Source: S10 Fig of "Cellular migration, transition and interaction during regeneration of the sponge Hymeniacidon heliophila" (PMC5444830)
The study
The authors let internal tissue of living sponges attach to glass coverslips placed inside a cut explant, then remove the coverslips and film the attached tissue in fresh seawater at 18–20°C as it begins to regenerate.

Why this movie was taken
To test the role of cell-cell interaction, freshly dissociated sponge cells (2x10^5, from a suspension that still held some undissociated clusters) were added over tissue at the start of regeneration. The paper says the field holds a basopinacoderm, the flat epithelial layer attached to the glass. Sponge tissue in these cultures also contains silica spicules. Single grayscale transmitted-light panel; no marker or dye is stated for this movie. One frame every 10 min, 100 frames; printed clock (h:min) runs from 00:00 to 16:30. Scale bar 50 µm. It is unsure whether the first frame was taken just before or just after the cells were added.

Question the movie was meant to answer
How do the added cells and the attached tissue behave, in position, shape and grouping, over the recording?

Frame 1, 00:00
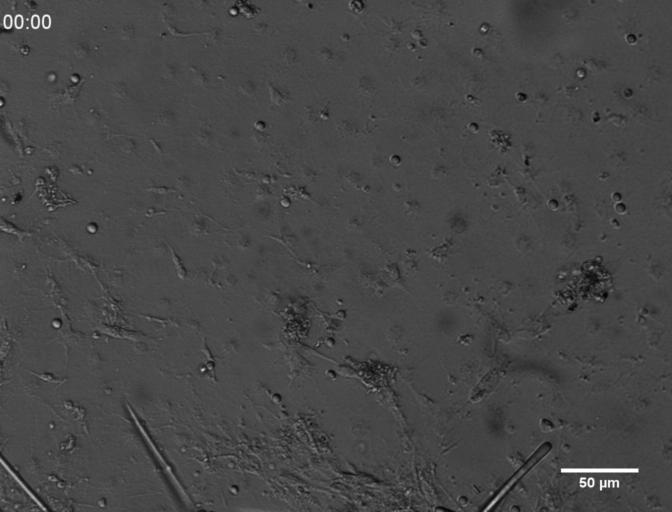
The attached tissue is early in regeneration, a thin living sheet on glass with separate cells and small groups above it. In sponges generally, basopinacocytes spread extremely flat and anchor the animal through secreted matrix. Above them, the mesohyl holds mobile cells, including archaeocytes, stem-like cells that crawl, sort and aggregate through adhesion between cells and to matrix. Regeneration draws on this mobility, so adding dissociated cells tests whether they join the attached tissue, cluster with one another, or stay apart.

At this moment the cells are mostly dispersed. Rounded, refractile cells about 6–8 µm across lie singly or in pairs, as expected of cells not yet spread; they could be newly added cells or residents, since the timing of addition is uncertain. Spindle-shaped and branched cells extend thin processes, showing that some are already attached and probably crawling. A few compact granular clusters, the largest about 35–40 µm wide, could be undissociated pieces or resident aggregates. The densest tissue, with aligned, fibrous-looking strands, lies near the spicules, whose one pointed and one rounded visible ends fit the styles known from this genus. The basopinacoderm itself is probably the smooth background: faint granular spots, roughly 20–40 µm apart, resemble the granule-ringed cell bodies of the basal epithelium in another movie of this study, while the cell margins are too thin to show.

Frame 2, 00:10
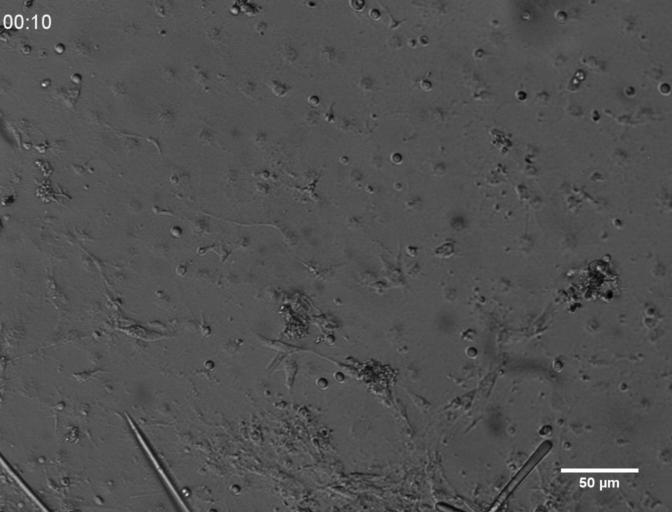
The loose cells above the attached tissue are already turning over quickly, while the basopinacoderm and the larger groups stay anchored. Most of the faint granular spots that probably mark basopinacocytes stay within about 2 µm of their places. Many rounded cells, by contrast, have left their earlier positions and others have appeared elsewhere, though a few have stayed put. Crawling, drifting and fresh settling could all contribute, and ten-minute gaps are too coarse to tell them apart or follow most identities.

Attached cells are remodelling their outlines, probably by actin-driven protrusion and retraction. Beside the left-hand strands, a cell now shows a broad, flattened spindle body where the tissue was narrower, and next to the central granular clusters several tapered cells extend processes that were indistinct before. An isolated spindle cell to the left of the central clusters is no longer at its site, so it has crawled off, rounded up or detached.

The three largest clusters hold their positions, with only small rearrangements at their surfaces, and there is no clear net aggregation yet. The pointed spicule has slid about 7 µm, mostly along its own length, while its neighbours barely moved, perhaps because nearby cells pulled or pushed it.

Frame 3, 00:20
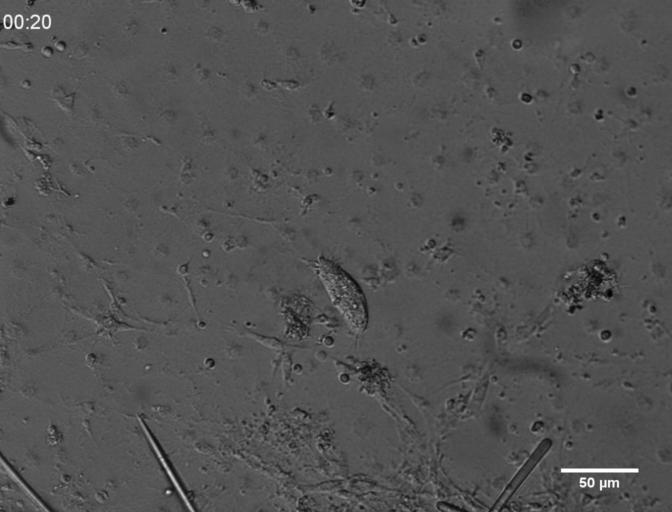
A visitor has entered the culture. The roughly 60 µm granular body beside the central clusters is almost certainly a ciliate, probably a hypotrich, with stiff bristles like cirri (bundled cilia used for walking) at both ends. It was absent ten minutes ago, far too fast for sponge cells to have assembled it, so it isn't an aggregate. Such ciliates graze on small particles and stir the water, adding another possible cause of loose-cell displacement; no feeding is visible.

The attached sponge cells keep remodelling. At the left-hand strands, the broad spindle body has given way to a star-shaped cell or group with several radiating processes. The tapered cell below the central clusters has lost its long, clear link to the neighbouring cluster, probably by retraction or detachment.

The three main clusters remain anchored without clear growth. The tip of the pointed spicule has now shifted about 8 µm sideways, across its earlier lengthwise slide, so it is loosely held but not under a steady pull in one direction; cells, the visitor or passive drift could each have moved it.

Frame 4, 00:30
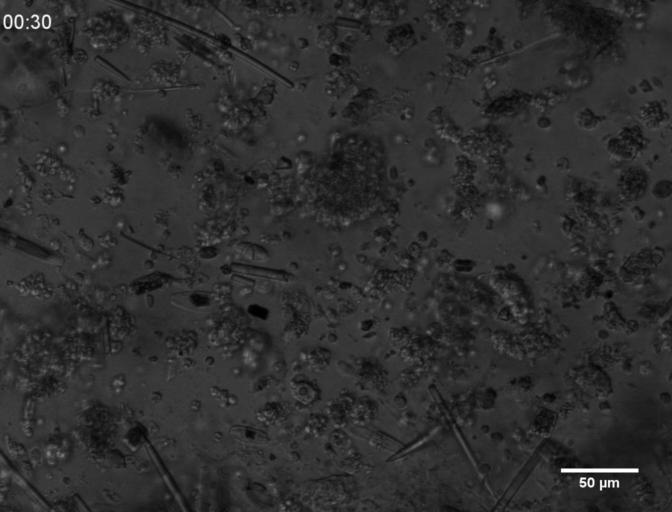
The dissociated cells have now arrived: within one interval the sparse field fills with rounded cells, granular clusters, spicule pieces and debris. Crawling or division couldn't supply this much material in ten minutes, so it must have settled from the added suspension. The cells seen from 00:00 to 00:20 were therefore probably residents for the most part, although a few early arrivals cannot be excluded.

The largest cluster, about 55–60 µm across, probably came in undissociated or clumped in suspension, so its size is not evidence of aggregation on the tissue. Several glassy, boat- or rod-shaped bodies look like diatom shells, probably carried over from the donor sponge.

The attached tissue appears to remain beneath: the lower spicules stay close to their earlier places, and granular material persists at the central cluster sites. Overlying material and dimmer light now hide the thin processes, so their absence doesn't show retraction. The ciliate is no longer visible; it has left or is obscured. Many bodies are still blurred above the layer, so settling is probably unfinished and it is too early to judge how added cells sort and join.

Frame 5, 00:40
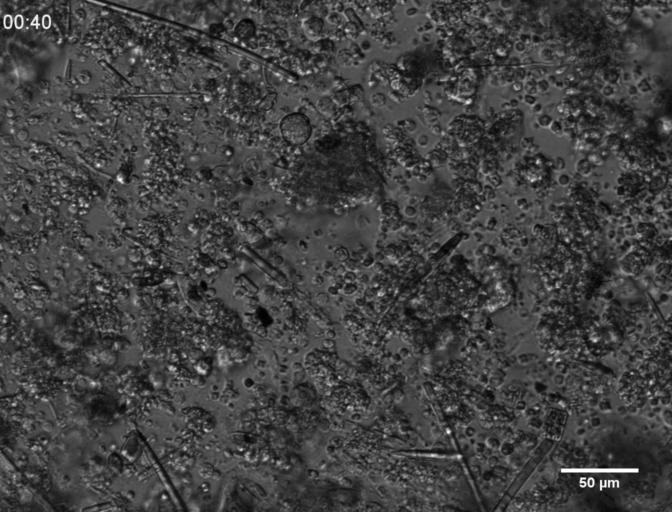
The added suspension is still raining down, so the tissue's load of cells rises sharply again. Areas that were bare ten minutes ago now hold many rounded single cells and broad granular groups. The brighter image reveals more detail but cannot account for this filling.

The granular groups now nearly merge, leaving narrow cell-free lanes. Surface adhesion probably helps hold touching cells together, but crowding by settled clumps would look the same, so this is not yet evidence of active aggregation. Most single cells remain round, without obvious spreading.

The largest cluster has changed outline, its lower edge withdrawing roughly 10 µm beside a smooth, cell-poor patch. It may be compacting, or shifting and tilting on weak attachments. A short pointed spicule that arrived with the suspension has swung about 30° where it meets a longer new spicule, which stayed nearly in place, so the short one is loosely held. A new, smooth-edged 20 µm sphere beside the cluster could be a protist or microalga.

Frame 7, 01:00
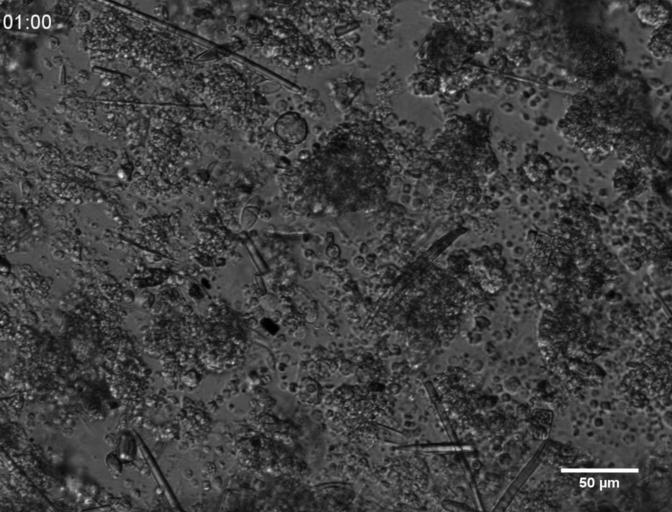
The added cells are beginning to consolidate into tissue-like masses, the first reasonable sign of aggregation beyond settling. To the right of the largest cluster, two lobes and the loose cells around them have become one broad mass with a continuous edge. Farther right, a loose patch has become a dense block beside a clearer lane. Much of this happened by 00:50, and the borders then sharpened.

In other sponges, dissociated cells bind through calcium-dependent proteoglycan aggregation factors, then crawl and pull together using actin. Similar adhesion and contraction are probably at work here, although late-settling clumps and sharper focus could contribute.

Joining is still local: many single cells remain round in the lanes, and a cluster about 25 µm across stays separate. The largest cluster has become rounder without shrinking clearly, while cells now occupy part of the bare patch below it, so the edge withdrawal noted at 00:40 was not sustained. The 20 µm sphere has barely moved, making an actively swimming protist unlikely.

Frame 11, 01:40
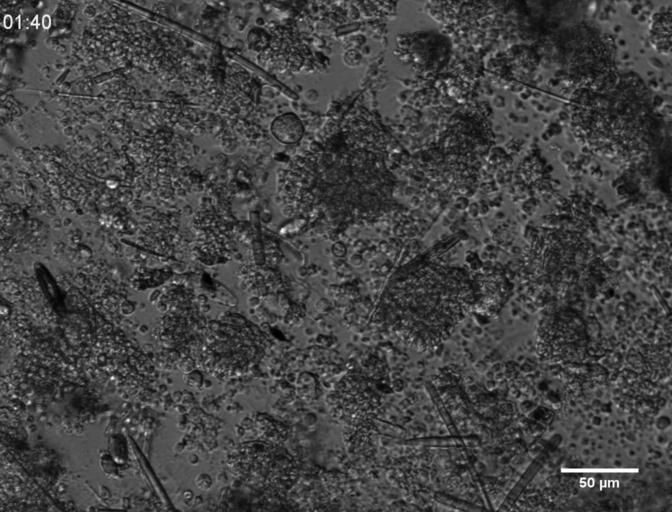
The added cells are gathering locally into denser bodies while the layer as a whole spreads, so condensation and spreading run side by side. Around the spicules beside the central-right mass, loosely packed cells have come together over successive frames into a sharply bordered body about 60–70 µm across. Adhesion and actin-based contraction would explain this, though settling into focus may sharpen the border. Meanwhile cells move into the open lanes elsewhere, and smooth cell-free area has fallen by about a third since 01:00.

The largest cluster behaves differently: it has become angular and slightly broader instead of rounding up further. A loose wisp of cells already lying in the lane above it has lengthened and now lines up with a needle-like sliver at the cluster's edge, making a tapering strand about 40 µm long. The wisp was there before the two met, so the cluster did not simply send it out; its cells probably crawled or stretched into contact. Just left of centre, cells have collected along a rod whose angle shifted steadily, suggesting that they pull on loose skeletal pieces.

Consolidation is not simply fusion: the two-lobed lower-left mass has developed a cleft as its right lobe gained a smoother outline, probably because each lobe is contracting locally. Many single cells on the right remain round and unincorporated.

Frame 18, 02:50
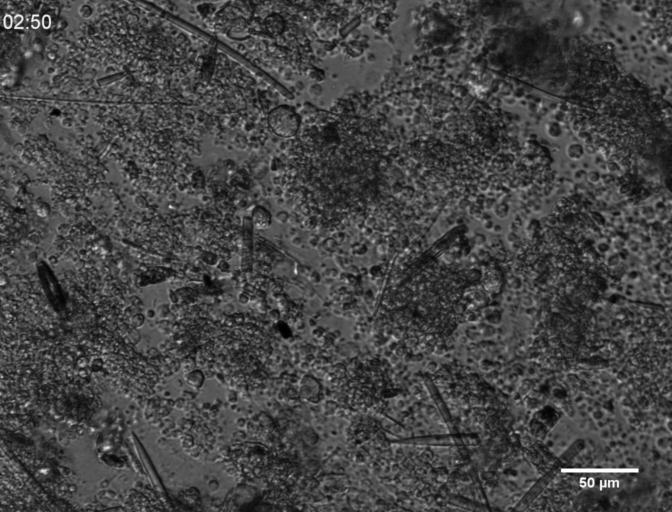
The added cells are moving from compact, separate aggregates toward broader, connected tissue. The gap between the largest cluster and the mass to its right filled gradually, so by 02:50 a nearly continuous layer of cells spans both. The largest cluster has also lost its angular outline and looks less dense, with more individual cells visible, probably because it is flattening as cells crawl outward and bind neighbours; a small focus change could add to this.

The tapering strand broke up early and is gone by 02:20, so it did not mature into a lasting bridge; its cells may have dispersed or joined the layer. The lower-left cleft has closed, making the local separation seen at 01:40 temporary.

Around the central-right spicules, the aggregate's sharp border became irregular from about 02:20, and loose cells now adjoin it. Its contraction was therefore not steady: adhesion and spreading now seem to outweigh rounding up. Many single cells on the right still remain round and unincorporated.

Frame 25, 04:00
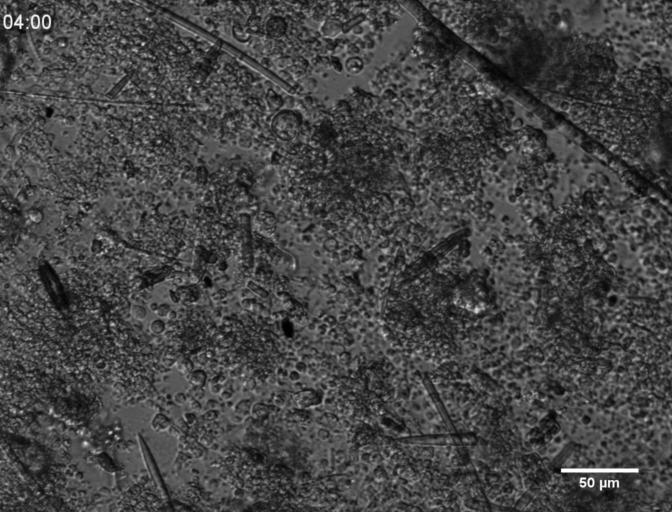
The added cells keep spreading into a looser, more even layer, extending the shift away from compact aggregates. The largest cluster has lost more density and blends into its surroundings, while cells gradually fill much of the cell-free floor to the right of the lower-left pointed spicule. Clear gaps across the field now cover about two-fifths less area than at 02:50. Crawling down from piled-up groups would explain both changes, with adhesion keeping neighbours in contact, though slumping or a focus shift could contribute. The block on the far right stays dense. This is not simple space-filling: the lane beside the upper-right mass has lost some of its rounded cells, which may have joined neighbouring groups or drifted away.

Other organisms are active too. A filament about 9–10 µm wide and over 200 µm long enters at 03:30, then shifts position, partly along its length. Its fine, regular cross-banding suggests a gliding cyanobacterium, though a worm is possible. A worm-like visitor about 100 µm long, perhaps an elongate ciliate, appears at left at 03:30, has moved about 50 µm by 03:40 and is gone by 03:50. Both entered too quickly to be sponge-built structures, and either could displace loose cells.

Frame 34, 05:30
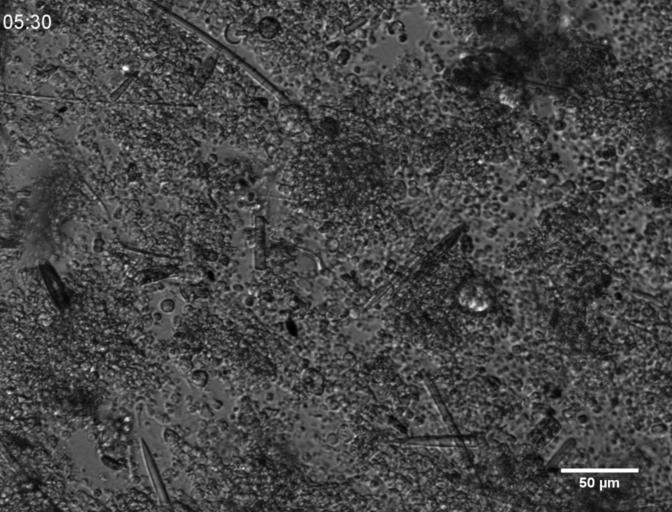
The added cells are mainly redistributing between groups now, with little further condensation. Rounded cells gradually dot the smooth lanes at upper right and the lower part of the cell-free strip beside the upper spicule, while open patches widen between the lower-left spicule and the lower central masses. Crawling and changing adhesions probably shuffle cells between neighbouring groups, though passing organisms could also sweep loose cells. The largest cluster keeps its place and stays dense, so the layer hasn't evened out into a uniform sheet, and many cells on the right remain round.

The banded filament withdraws, comes back along the same track, then leaves and briefly reappears at lower right. Such reversals and its cross-bands, about 4 µm apart, fit a gliding cyanobacterium, though a worm isn't excluded. Its return moves sponge material: a dark clump roughly 35 µm wide, which had stayed by the upper lane for more than two hours, shifts about 45 µm along the filament's track between 04:20 and 04:40 and lodges against the upper-right mass. Pushing by the filament is the likely cause, so that clump was only loosely held.

A feathery, blurred body appears at left only at 05:30, too suddenly for sponge growth; it is probably another visitor or drifting material.

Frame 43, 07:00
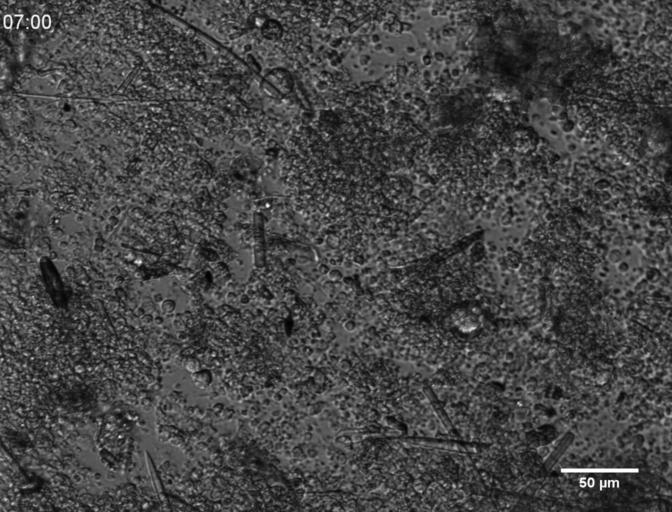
The added cells keep the field covered while their thickest pile thins. The largest cluster, whose density hardly changed from 04:00 to 06:20, pales by 07:00 and its individual cells become easier to see. Cells are probably leaving its upper layers for the surrounding sheet, though slumping is possible. Overall cell-free area does not grow, so the spread is maintained.

Gaps still open and close locally. Beside the tip of the central-right spicule bundle, rounded cells thin out from about 06:00, exposing a patch roughly 30 µm wide, and a lane below the upper-right mass clears progressively. The lower-left open patch does the opposite, as a granular group now occupies much of it. Local adhesion and crawling probably contribute, though loose cells may also have been swept away.

The spicules in the bundle splay and tilt by about 15°, mainly after 06:20, suggesting that surrounding cells still pull on loose skeleton.

A tapered rod, probably the banded filament returning, pushes in from the right from 06:00 to 06:20, then is gone by 06:30; it may have disturbed cells there. The feathery body is gone by 05:40, supporting a passing visitor or drift. The dark upper-right clump loosens, and a separate dark patch appears below it only at 07:00, too abruptly to be gradual aggregation.

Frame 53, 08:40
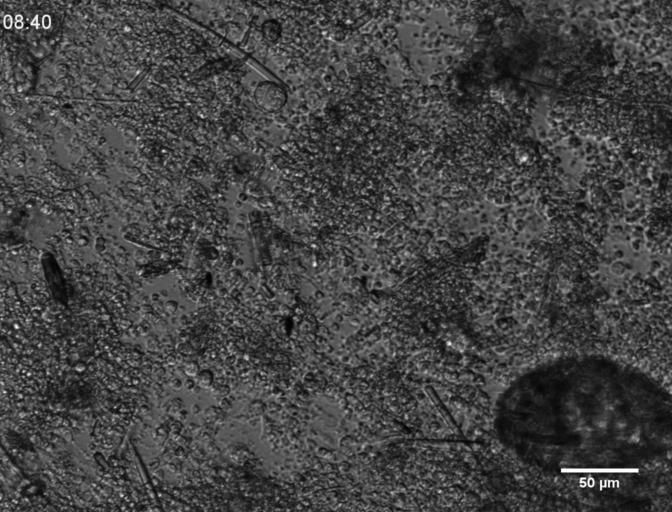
The added cells keep regrouping locally, with no overall fusion. Between the lower-left spicule and the lower central masses, open patches multiply and widen from about 07:50, and most persist at 08:40 as cells collect along their borders. Elsewhere gaps close, so the total cell-free area barely changes. This gradual clearing fits crawling toward adhesive neighbours, although passing organisms could also dislodge loose cells. Around the central-right spicules, the mass stays in place but its outline blurs as cells adjoin and partly cover the bundle. Many rounded cells farther right remain separate.

The dark patch first seen below the upper-right mass at 07:00 fades by 07:50, so it was transient rather than a lasting aggregate. The granular body beside the lower-left spicule also loosens or leaves, opening a clear patch.

A large, opaque body, over 110 µm long with a smooth rim, is present at 08:40 but absent at 08:30. That is too fast for sponge assembly; it is probably a small animal, perhaps an ostracod, or a large ciliate. It hides the cells beneath, so their fate is unknown.

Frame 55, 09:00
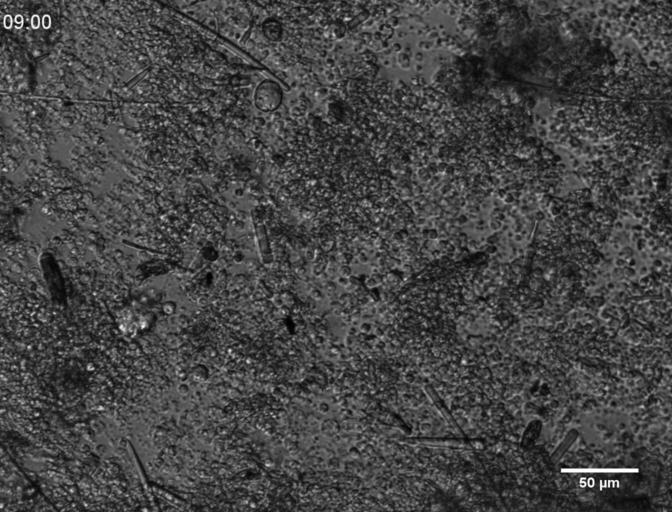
The visitor has left the cell sheet mostly in place but probably stripped loose material from thicker piles. By 08:50 the opaque body is gone, and its former site holds dense rounded cells, two diatom-like shells and an open patch roughly 35 µm wide. Just above that site, the far-right block, steady in density until 08:30, is abruptly paler and stays so, with a thin spicule more clearly exposed. Such a step, coinciding with the visitor, points to sweeping rather than crawling.

A bright granular body on the central-right mass also vanishes by 08:50, leaving a pale patch. In the same interval a similar clump, nearly 30 µm across, lands at left some 200 µm away. It may be the same body carried across, and it was certainly not assembled there. By 09:00 its outline is irregular and looser, perhaps as its cells attach and spread, although passive crumbling is possible.

The open patches between the lower-left spicule and the lower central masses shrink and become dotted with cells, mostly by 08:50. Because the refilling is quick and coincides with the departure, stirring and resettling probably contributed alongside crawling. The upper-right mass holds its place, so the added cells remain a patchy layer.

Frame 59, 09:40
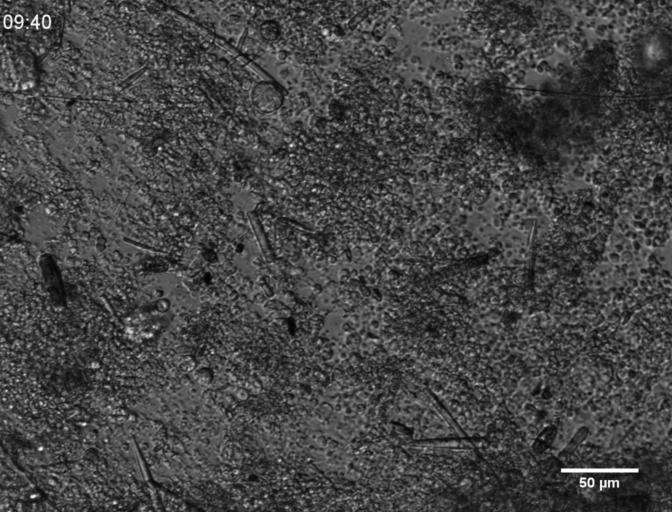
The added cells still form a patchy, locally shifting layer, but the dark upper-right mass proves to be only loosely attached. It stays nearly in place until 09:30, then shifts about 35–40 µm toward the lane below within one interval, exposing rounded cells and a small open patch where it had lain. This jump suggests a raised clump being dragged or swept over the layer rather than coordinated crawling. A blurred body also appears nearby at 09:40, so a visitor could be responsible.

Slower change continues elsewhere. Cells clear from a patch about 15–20 µm wide at the upper end of the central rod by 09:30, and it persists, consistent with local crawling and adhesion. The bright clump at left briefly looks compact and smoother at 09:20, then becomes irregular again while a cell-free patch remains beside it. Steady spreading is therefore not supported; it may contract intermittently or simply tilt. Many right-hand cells remain round.

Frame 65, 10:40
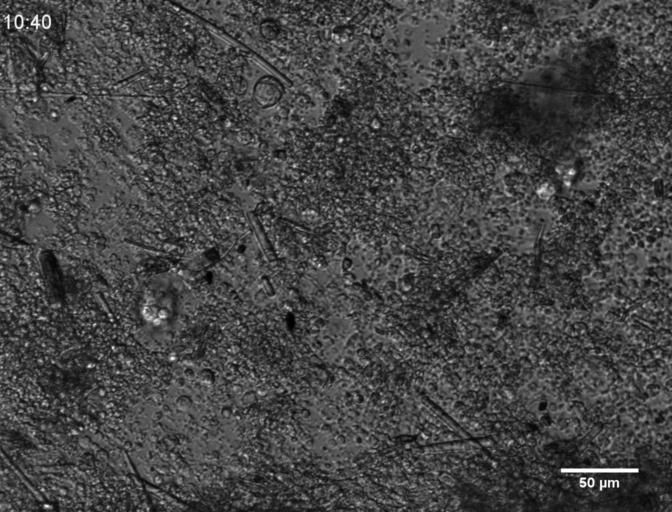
The added cells are closing several small gaps, so the layer becomes more evenly occupied without fusing into one mass. The patch at the upper end of the central rod stays open for much of the hour but is mostly filled by 10:40, making that clearing temporary. The cell-free patch beside the bright left-hand clump also fills, mainly after 10:30, probably through crawling, although resettling could contribute.

That clump first rounds up, keeping a compact, smooth rim from 10:10 to 10:30. By 10:40 a translucent fringe surrounds its bright core. Contraction followed by spreading of peripheral cells would fit, but so would tilting or partial collapse, and the soft edge may be out of focus.

The dark upper-right mass stays near its new site after its jump and becomes more diffuse, perhaps loosening. A refractile group grows clearer at its lower margin from 09:50, and a second appears abruptly by 10:30, more likely exposed or shed than newly assembled.

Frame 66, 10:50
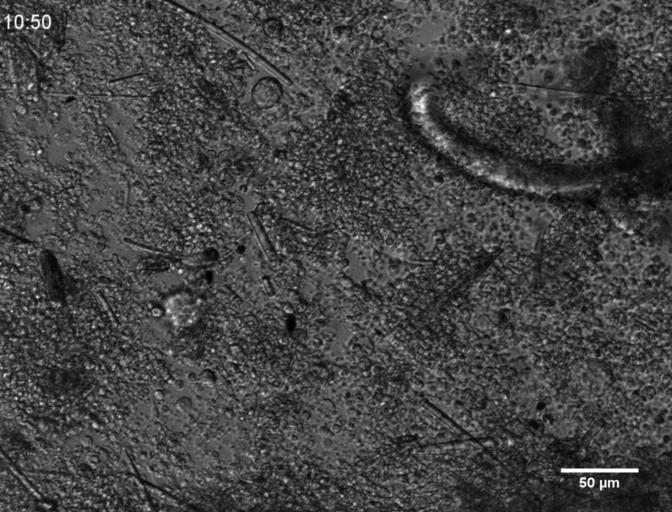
A large worm-like visitor is now disturbing the upper-right tissue, revealing which cells are firmly held. Its curved body, at least 170 µm long and roughly 15–20 µm wide, was absent at 10:40, so it can't be a sponge-built strand; it is probably a small worm, such as a nematode, or an elongate ciliate.

Most of the dark mass has left its site, exposing rounded cells, smooth cell-free floor and a long, thin spicule that stays in place. The mass probably lay loosely on the layer and was pushed aside; a dark area at the far right may be part of it. The refilled cell layer beneath persists. The two refractile groups are also gone from their sites, displaced or hidden.

The left-hand clump has shifted about 15 µm and become granular, with cell-free floor exposed beside it and no fringe. This weakens the last note's suggestion of peripheral spreading: the clump is more likely poorly anchored and tilting or rolling.

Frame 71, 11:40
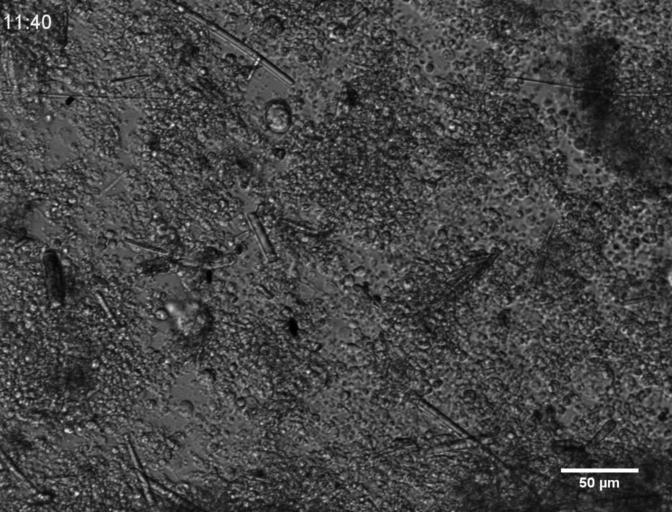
The attached and settled cells survive the worm's visit largely in place, so most of the layer is held firmly enough to resist brushing. The animal's curved end is still at the right edge at 11:00 and 11:10, then gone by 11:20. Dense rounded cells cover most of its former track, and the long spicule there has barely moved. The dark mass was displaced but not removed: it remains to the right across that spicule, with open lanes at its edge. Bright granules at its lower margin shift between frames and vanish by 11:40, probably loose material.

Farther left, a smooth 20 µm sphere moves about 15 µm away from the upper spicule in small steps and becomes grainier, while a cell-free patch opens behind it. Neighbouring cells may be pulling it, though a slow protist is possible.

The bright left-hand clump rounds up at 11:20, then becomes lobed and duller without spreading, consistent with intermittent contraction or rolling. Some small gaps near the centre fill, while the floor below this clump clears.

